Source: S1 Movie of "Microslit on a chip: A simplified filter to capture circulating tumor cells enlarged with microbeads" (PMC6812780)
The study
The authors build a glass chip with one long, shallow slit (8 µm high, 27.9 mm wide) as a size filter. MCF-7 human breast cancer cells, standing in for circulating tumour cells, are spiked into human whole blood whose plasma has been replaced with PBS/EDTA. The blood is mixed with 3 µm beads coated with anti-EpCAM antibody, meant to bind the cancer cells and enlarge them.

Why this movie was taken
It shows whole blood being injected into the chip. A diamond-shaped barrier lies between the inlet and the slit, designed to even out the flow. The chambers beside the slit are about 50 µm deep. No fluorescent marker is described for this movie; the late view is in colour and labelled "40X", apparently magnification. The first frame is dark and may be a title or transition. Flow rate, frame interval, scale bar and the exact sample filmed are not stated; the standard protocol uses 100 µL/min.

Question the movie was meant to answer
How does blood move through the chip, how is the flow distributed along the slit, and what happens to cells and beads there?

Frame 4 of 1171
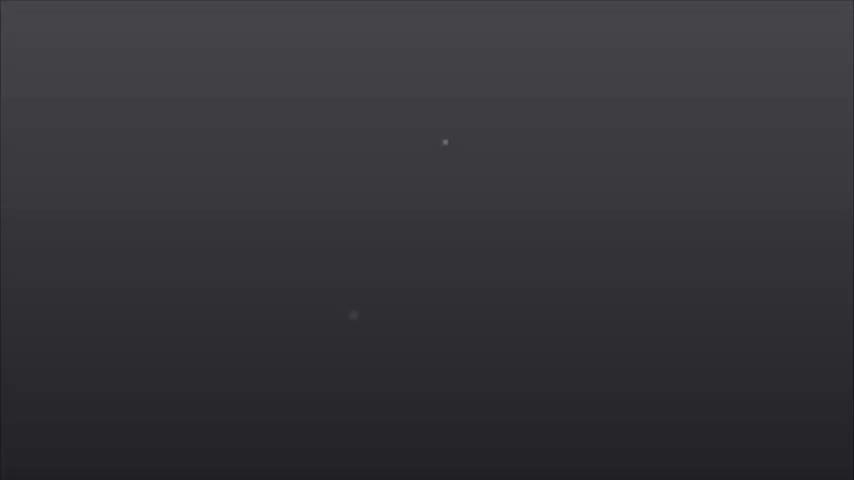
The system is a suspension of human blood cells about to be sorted by size and deformability in a slit only 8 µm high. Red cells, known from other work to be flexible discs about 8 µm wide and 2 µm thick, should tilt, fold and slip through, as should platelets and single 3 µm beads. White cells are rounder and nucleated, so most should squeeze through more slowly and some may lodge. MCF-7 cells, typically 15 to 20 µm across, display EpCAM, an epithelial adhesion protein that blood cells generally lack. Anti-EpCAM beads should therefore coat them selectively, making them larger and probably harder to squeeze through. Replacing plasma with PBS/EDTA removes most clotting proteins and chelates the calcium that coagulation needs, so retention should depend more on size than on clotting.

The movie tests whether blood, split around the diamond barrier, reaches the whole slit evenly; local fast flow could force cancer cells through, while stagnant regions could collect blood cells. The dense red cells should themselves trace the flow.

No blood, slit or barrier is recognisable yet. The smooth shading with two isolated specks looks like a title or transition background, so the specks cannot be taken as cells or beads, and the flow state is unknown.

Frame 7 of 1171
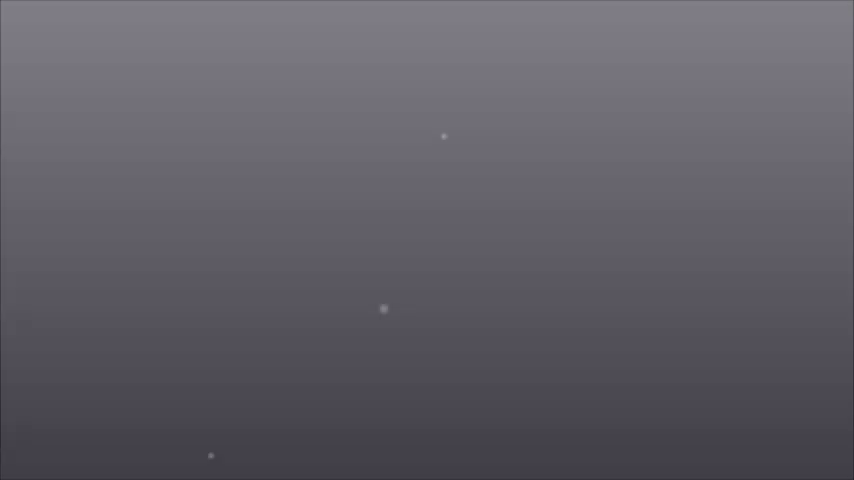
The blood and its spiked cancer cells are still out of view, so this interval says nothing yet about flow or sorting. Arriving blood should look quite different: red cells, packed with light-absorbing haemoglobin and normally making up around 40% of blood volume, would probably darken the chamber behind a moving front that bends around the diamond barrier. Instead the whole field brightens together, keeping its smooth top-to-bottom shading, with no front, chamber wall or slit edge.

The few pale specks shift slightly and by different amounts, and a third is now visible, but they are too sparse and featureless to be identified as blood cells, MCF-7 cells or beads. A title animation fading in is the likeliest explanation, which supports the earlier reading. The specks' drift should therefore not be used to judge flow direction or speed.

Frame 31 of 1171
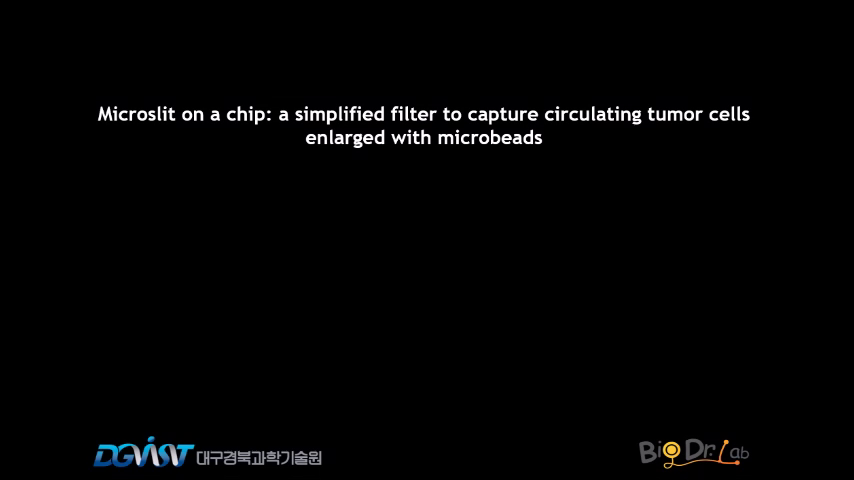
The blood cells, MCF-7 cells and beads have still not been shown: the title fades in while the shaded background and its specks fade to black. This confirms that the specks belonged to a title animation, so nothing so far bears on flow or capture.

The title does name the central idea, tumour cells "enlarged with microbeads". An unlabelled MCF-7 cell is wider than the 8 µm slit, but a cell can flatten and its nucleus can deform under pressure, so some would probably squeeze through. Beads bound to EpCAM should yield far less than the cell. Two 3 µm beads on opposite faces would take up 6 µm of the slit height, leaving about 2 µm for the cell between them. Capture would then depend on how much EpCAM a cell displays and how firmly the beads hold under shear, neither of which is tested here.

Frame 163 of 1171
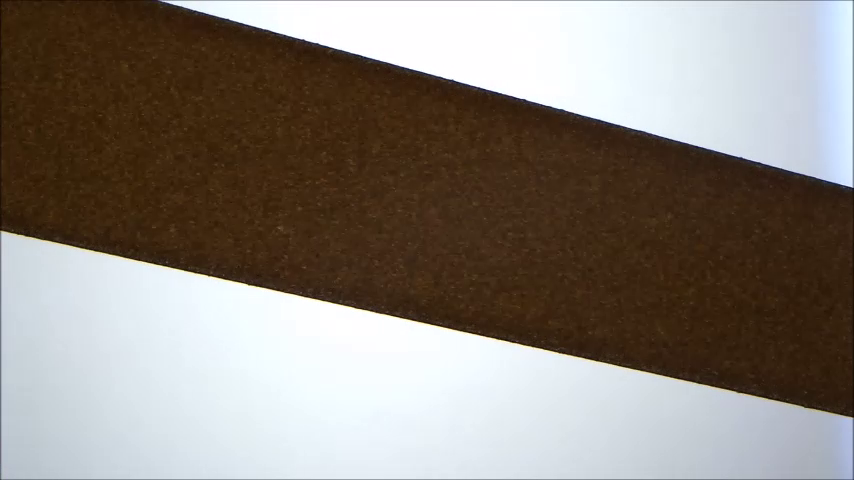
Blood has now come into view, already filling the channel that leads from the inlet port, so the front I expected was not captured here. The brown, finely grained band is what packed red cells should look like in transmitted light. If this channel is about 50 µm deep like the chambers, and cells occupy about 40% of the volume, light crosses roughly ten red-cell thicknesses of haemoglobin. That would hide most individual white cells, MCF-7 cells and beads, and none can be identified.

The inlet slides out of view together with the marks in the surrounding glass, so the view is travelling along the channel; this displacement is not blood flow. The suspension stays evenly dense, without clumps, gaps or visible clots, as expected with most clotting protein removed and calcium chelated. Flowing red cells often drift from walls and leave a paler, cell-poor layer, but none is resolved here; the slightly darker margins may come from the channel walls. Speed and sorting remain untested.

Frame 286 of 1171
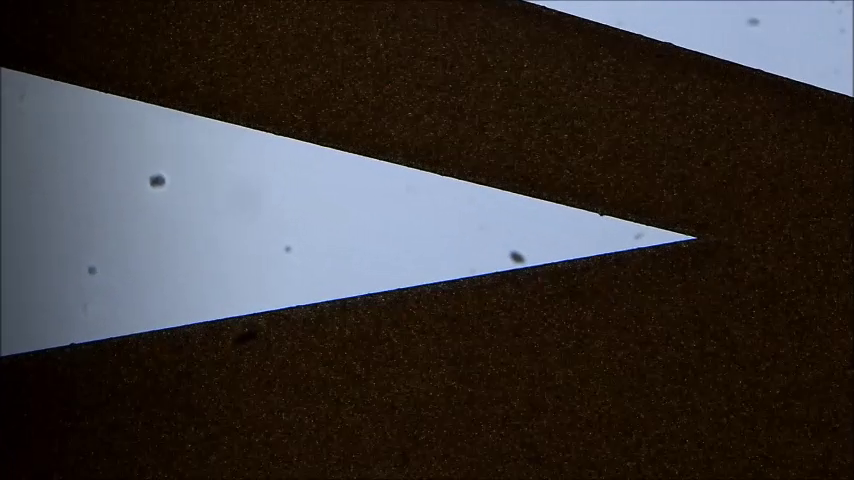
Blood has reached both sides of what is probably a corner of the diamond barrier, the clear wedge of solid glass that displaces it. The suspension is continuous around the tip, with no trapped air or pale, cell-poor pocket, so red cells have filled even this sharp turn. In a passage this shallow, viscosity should dominate inertia, letting blood follow the corner without a swirling wake, but equal filling does not prove equal flow. Direction and speed cannot be read from the fine grain while the view is moving.

The haemoglobin-rich blood lightens and darkens together with the adjacent glass, so this reflects illumination rather than a change in red-cell density. Dark specks, including one over the blood, keep their spacing from the wedge; they are not cells carried by flow.

The band I called the inlet channel is probably one arm running alongside the diamond.

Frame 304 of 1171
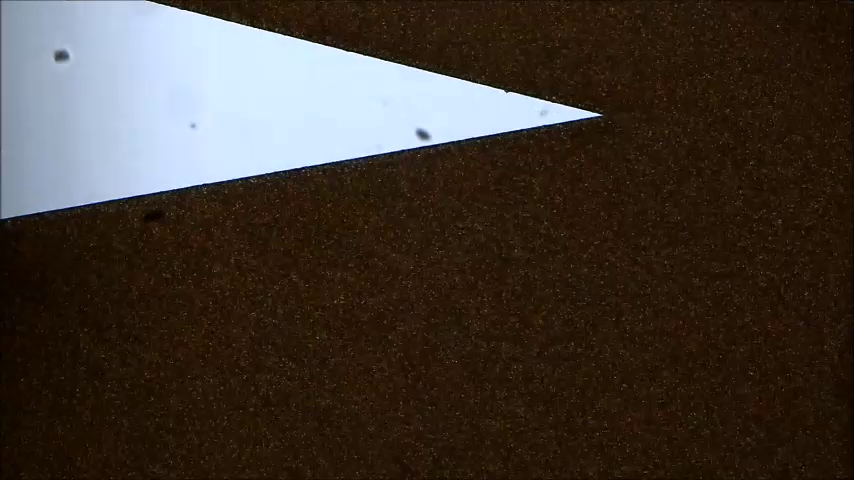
The red cells continue as one evenly dense suspension past the tip of the glass wedge, and the panning view now shows a broad expanse of blood where before there were mainly two bands. No pale seam or cell-poor streak trails from the tip, so the suspension on the two sides is continuous there. That fits good filling, but says nothing about how much blood each side carries.

The blood also shows no coarse clumps. Red cells at low shear normally stack into rouleaux, bridged by plasma proteins, chiefly fibrinogen; replacing plasma with PBS should have removed most of that bridging, which probably helps keep the cells dispersed. Small stacks would be hidden at this density.

Haemoglobin's reddish-brown tone is clearer, but the glass brightens too, so neither dilution nor oxygenation is implied. The grain cannot be followed as individual cells, leaving flow speed, MCF-7 cells and beads unresolved.

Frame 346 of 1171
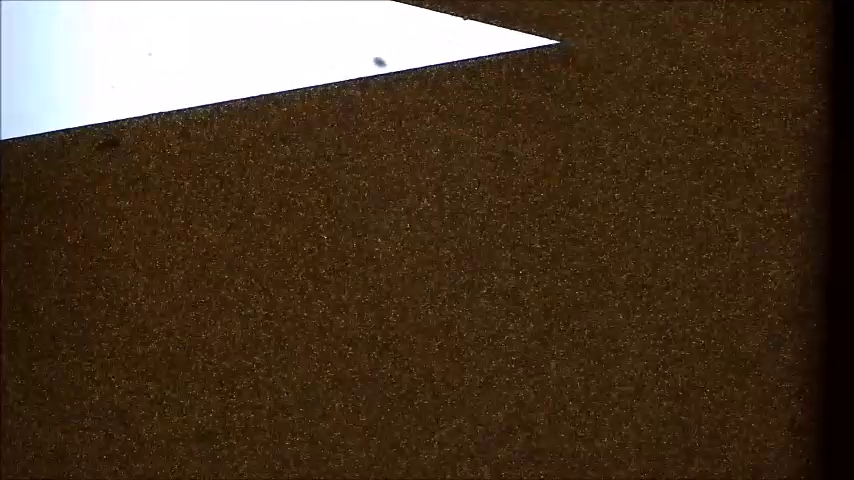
The red cells still fill the space around the barrier tip as one dense suspension, with no visible clump, gap or front developing, so the blood shows no sign of settling into patches or clotting. The dark, blurred band now beyond the tip keeps its distance from the wedge while the view swings back and forth. It therefore belongs to the chip or its holder, perhaps a port rim, and is not a mass of packed cells advancing.

Along the wedge's lower edge, the blood now has a narrow, greyish margin. Red cells may be sparser there, because flowing cells drift from walls or the channel becomes shallower at its edge; glare from the overexposed glass could look the same. A faint dark smear just off the tip could be a few cells held in slow flow, but optical shading is equally possible.

The grain gives no followable cell paths, so flow direction, its split and tumour-cell capture remain unresolved.

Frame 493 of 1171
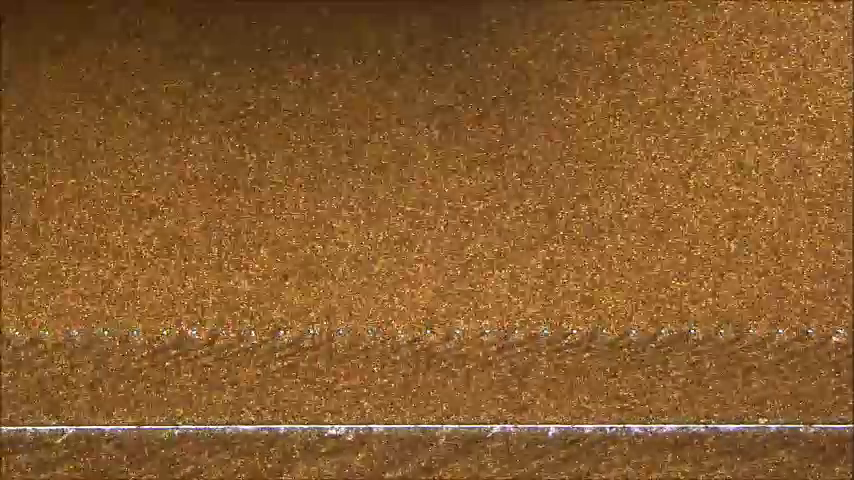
The red cells have probably passed through the filter, because dense blood now lies on both sides of a thin, pale line running straight across the view. At 8 µm high, the slit would hold only about a sixth of the haemoglobin path of a 50 µm chamber, so it should look pale. This fits flexible red cells slipping through, although glare from a glass edge could also brighten the line, and the passage itself was not caught.

Between the evenly spaced row of points and the line, the blood is about as dark as in the chamber, so that band is probably not the slit. The points and adjoining oblique streaks are probably chip features, such as supports or etched texture, rather than captured cells or flow paths. Whitish flecks along the line could be glare, beads or retained cells.

No cell-poor sector or growing plug appears along this stretch. A dark patch beside the wedge keeps its place there, so it is a mark or stuck cells. Flow speed and tumour-cell capture remain unresolved.

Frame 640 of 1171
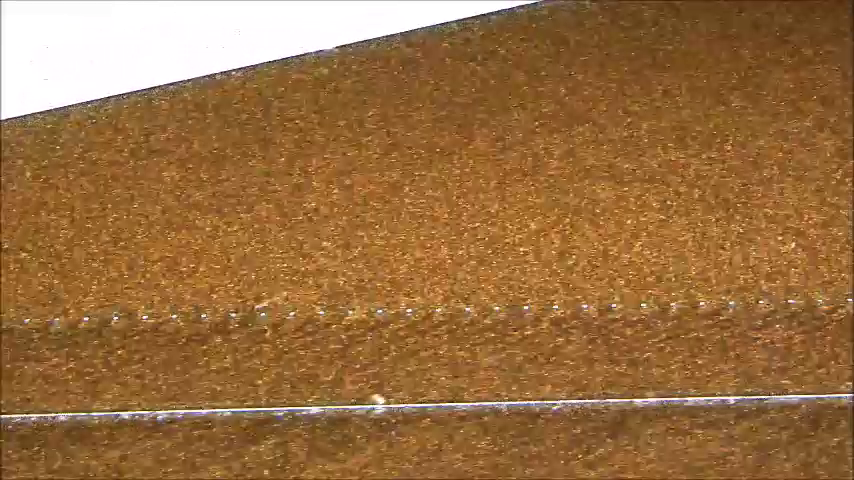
The red cells fill the tapering space between a slanting glass face, probably the diamond barrier, and the filter line. No empty corner or packed zone shows as the view travels along it. If blood enters at the wide end and leaks through the slit along the way, less remains to carry farther in. Narrowing the passage would then help keep cells moving and even out the pressure driving them through. This fits the design, but even filling is not proof of even flow.

A bright clump sits against the chamber side of the line and keeps its place there, so it is stuck rather than carried by the blood. It spans nearly half the spacing between neighbouring points, probably several tens of micrometres, so it is too large to be one beaded MCF-7 cell. An aggregate of beads and cells would be held on this side, but debris is equally possible. Blood stays dense on both sides of it, with no local plug visible.

The greyish margin recurs along this glass face, supporting a thinner cell layer, perhaps over a sloping etched wall. Panning blurs the grain, so cell speed and passage remain unmeasured.

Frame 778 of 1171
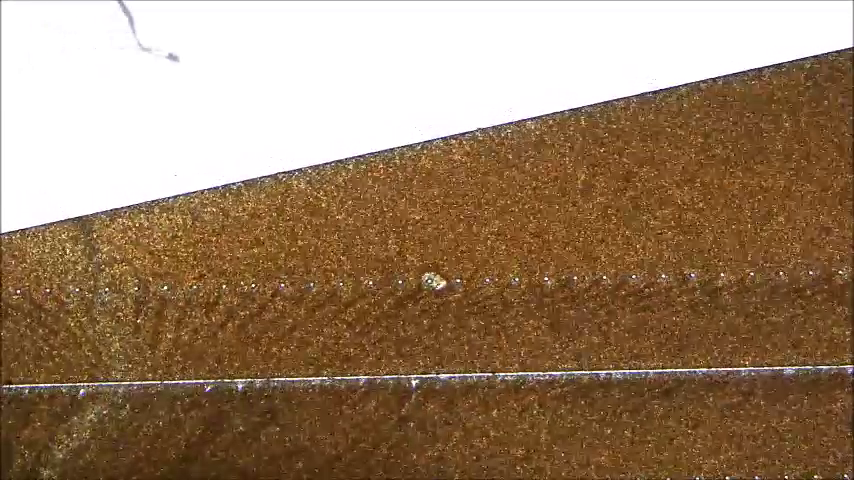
The red cells fill the passage as it narrows, and near its narrowest visible part their flow pattern begins to show. The pale streak bends where it crosses the filter line, and dark streaks below the row of points lean toward it from both sides. A mark or glare would not bend at the slit, so the streak is probably a slow or cell-poor seam in the blood, drawn through the filter and carried on beyond it. No packed layer of cells backs up along the line.

A grainy, bright clump has come into view at the row of points. It keeps its place among them, so it is held rather than carried. It is nearly as long as the spacing between points, probably around a tenth of a millimetre, which is far too large for one beaded MCF-7 cell. Its multiple bright grains suit an aggregate of beads, perhaps with cells, but debris is equally plausible. Lying short of the line, it has probably snagged on a support rather than been stopped by the slit.

A second row of points beyond the line strengthens the reading that these are chip features.

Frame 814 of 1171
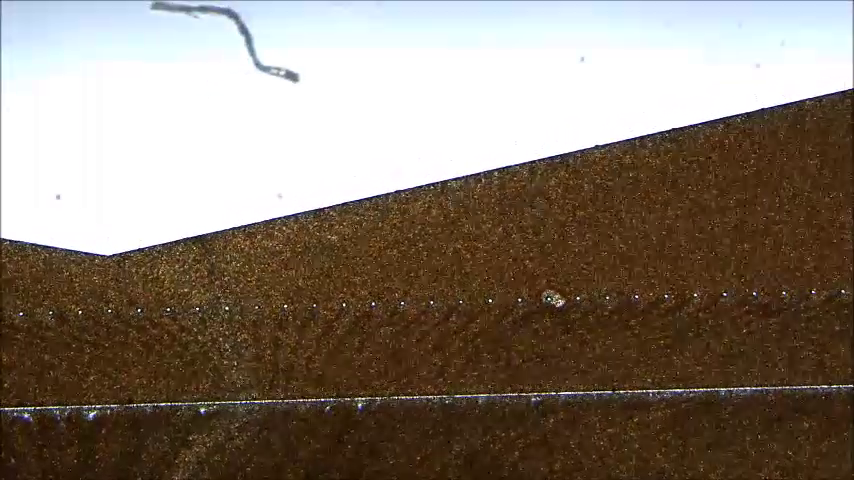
The blood from the barrier's two arms probably meets here and turns through the slit. The glass corner facing the filter comes into view, so the passage is narrowest at this tip and widens again beyond it. The dark streaks below the row of points slant oppositely on either side of the pale band, as trails in two converging streams would, which strengthens its reading as a seam in the flow. It could be cell-poor layers from the two glass faces merging where the arms meet. It lies off the tip, nearer the clump, which might mean the arms deliver unequally. Fixed chip texture remains possible.

Once the view settles, the clump stays put while the surrounding grain gives no trackable paths, supporting retention. The blood darkens as the glass's upper margin also dims, so exposure, not cell packing, probably explains it. Speed and clump identity remain unresolved.

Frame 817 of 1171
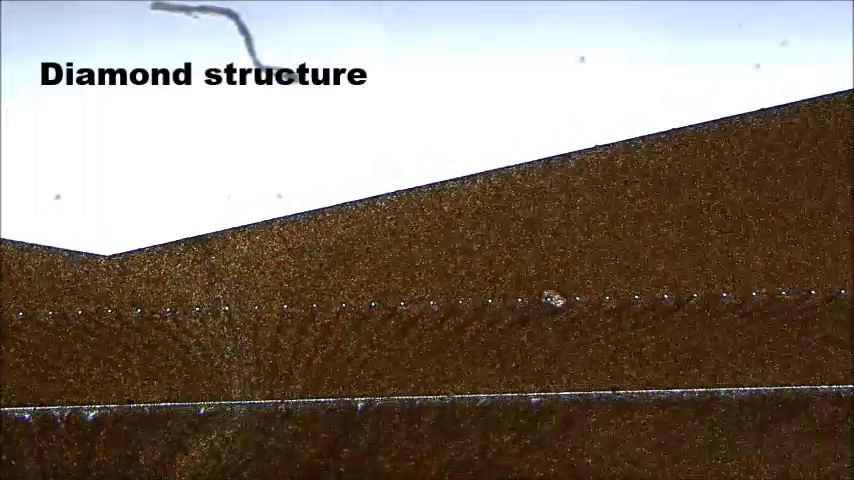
The red cells are probably streaming past the diamond's tip toward the slit, while the suspension as a whole keeps the same dense distribution. The view now holds still, and the caption names the clear glass wedge as the diamond structure, confirming what I had inferred. Against the fixed glass edge and row of points, the fine grain re-forms from frame to frame, as cells replacing one another would make it do, though video noise could contribute and no single cell can be followed.

The pale band stays just off the tip, and the streaks beside it still slant oppositely. Its fine outline varies slightly within that fixed place, which suits a lasting seam between two streams better than a mark in the glass, without proving it. The streaks may be wakes trailing from the points, if those are posts.

The bright clump holds at its point with dense blood around it, so it remains retained, and no plug forms. A few faint flecks along the filter line come and go too briefly to count as cells passing.

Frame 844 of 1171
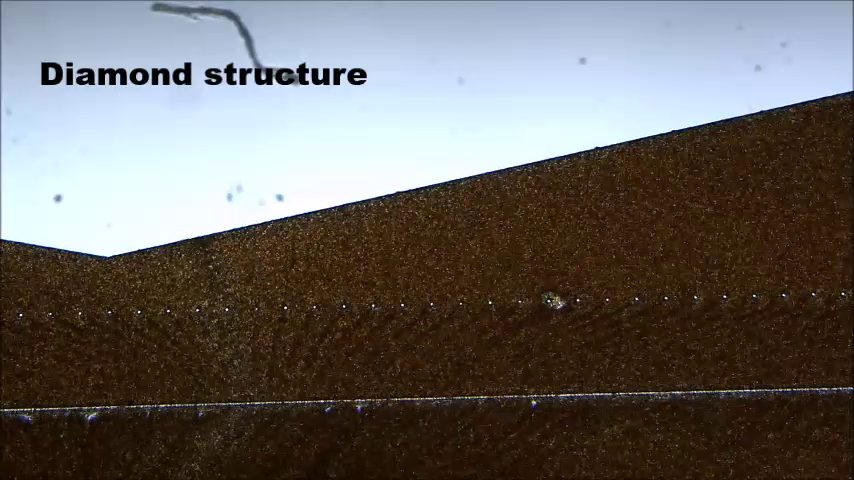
The red cells probably keep streaming from both arms of the diamond toward the filter in a steady pattern, because the pale seam off the tip and the streaks leaning toward it from either side hold their places while the grain around them keeps changing. The streaks start at the row of points, which suits wakes behind small posts. The seam continues faintly past the filter line, slanting there, as a cell-poor stream carried through the slit would, although a fixed optical feature remains possible.

The bright clump does not grow or shift, so it probably gathers no further visible cells or beads here, and blood stays dense around it. Several flecks persist at fixed points on the line, suggesting stuck material or glass defects; others flicker too much to judge. Blood and glass darken together as exposure falls, so the red cells are not packing. Flow speed and MCF-7 capture remain unresolved.

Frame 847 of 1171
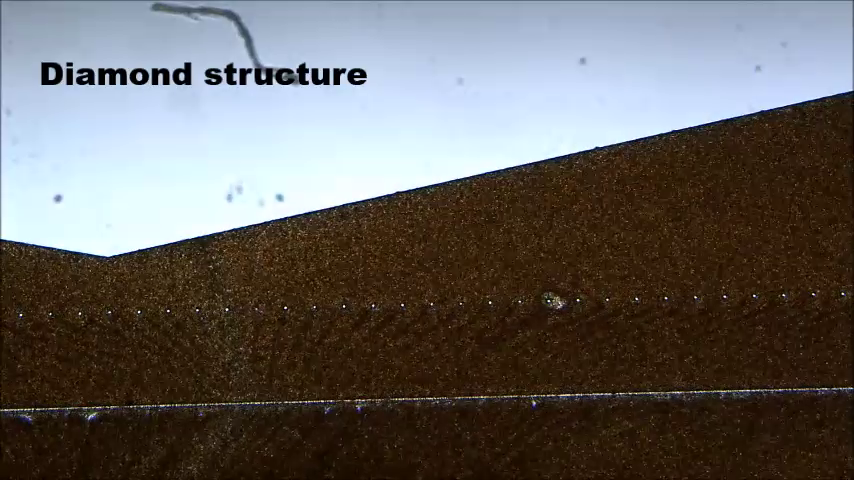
The red cells show no new behaviour overall: the suspension stays evenly dense, the pale seam off the diamond's tip and the slanting streaks hold their places, and the bright clump keeps its outline at its point, with no visible gain or loss of grains. The slight dimming is shared with the glass, so it does not mean the cells are packing.

The grain does reveal two speeds. In both arms and below the posts it is almost wholly replaced, but in the seam beside the glass much of the same grain persists. Video noise would scramble both alike, so cells are probably fast in the arms and nearly stagnant where the two streams press against the wall. If the standard 100 µL/min applies and spreads evenly, blood would average about 1 mm/s in a 50 µm deep chamber as wide as the slit, and about 7 mm/s inside the slit. At ordinary video rates, a red cell would then move several cell widths between frames, which suits the turnover in the arms without measuring it. Tumour-cell capture remains unresolved.

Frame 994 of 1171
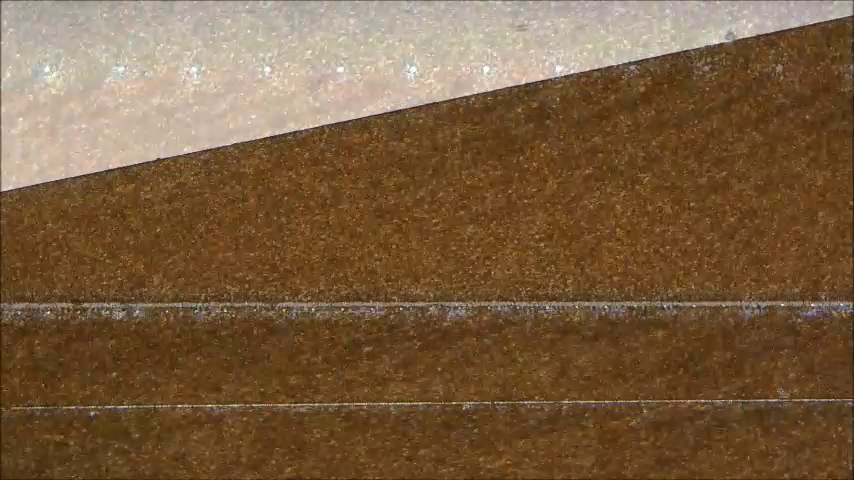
The red cells converge on the filter from both arms of the diamond. While the view holds still, the dark streaks are seen to begin at the posts and curve toward the slit, steep beside the seam and ever shallower farther along an arm. Blood that runs along each arm and is drawn sideways through the slit would trace these paths, and their start at the posts shows that it moves from posts to slit. The cells between the streaks keep being replaced, while those in the seam beside the glass linger, as at a stagnation point between two meeting streams. Together this makes etched texture an unlikely explanation.

The seam stays about four post spacings to the clump's side of the tip, so the arms probably do not push equally there. It passes through the slit as a paler band and bends away beyond it, so this sector may carry fewer red cells.

The bright clump stays at its post until it leaves view, with no visible growth or plug, so it is still held but unidentified.

At the end, this view dissolves into a more magnified one. The two lines are therefore superimposed views, not opposite edges of the slit, and the cell-like grain over the glass is not leakage. Whitish flecks along the incoming line could be glare or retained cells and beads; the overlap prevents judging capture.

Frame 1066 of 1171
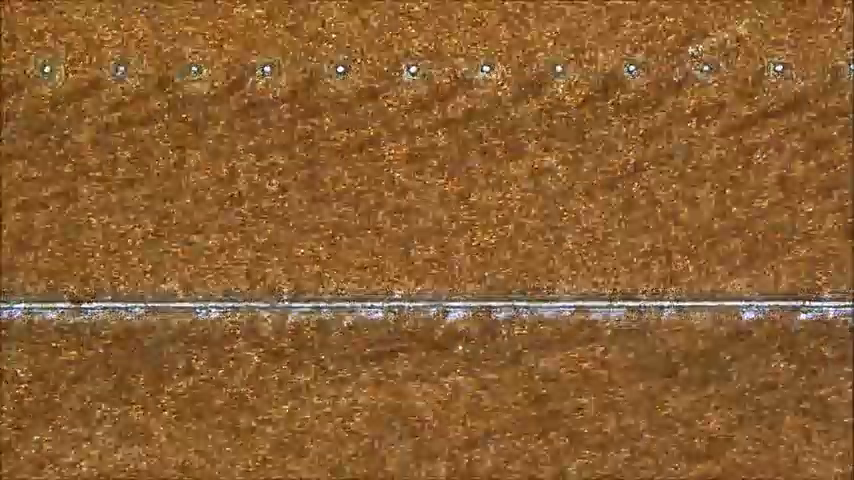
The red cells probably pass through the filter here without backing up. At 10X, once the overlap with the earlier view clears, the chambers on both sides of the line are about equally dense, and no dark, packed layer builds along it.

The streaks below the posts lean the same way across most of this view, as blood arriving mainly from one arm would do. Each starts at a post and trails toward the slit, while the grain along it keeps being replaced, so they are wakes in moving blood rather than fixed texture. They are darker than their surroundings, so they probably carry more densely packed or differently oriented red cells rather than the cell-poor fluid I suggested. The softening of the grain at the end comes with subtle changes in the line, so it may be image processing rather than a change in flow.

The whitish patches lie almost entirely on the far side of the line, and with one dark speck they stay put without clearly growing. They could be cell-poor pockets behind partial blockages, retained beads or cells, or light scattered by the glass edge. A grainy cluster near one post also persists. None can be identified as a beaded MCF-7 cell, so capture remains unproven.

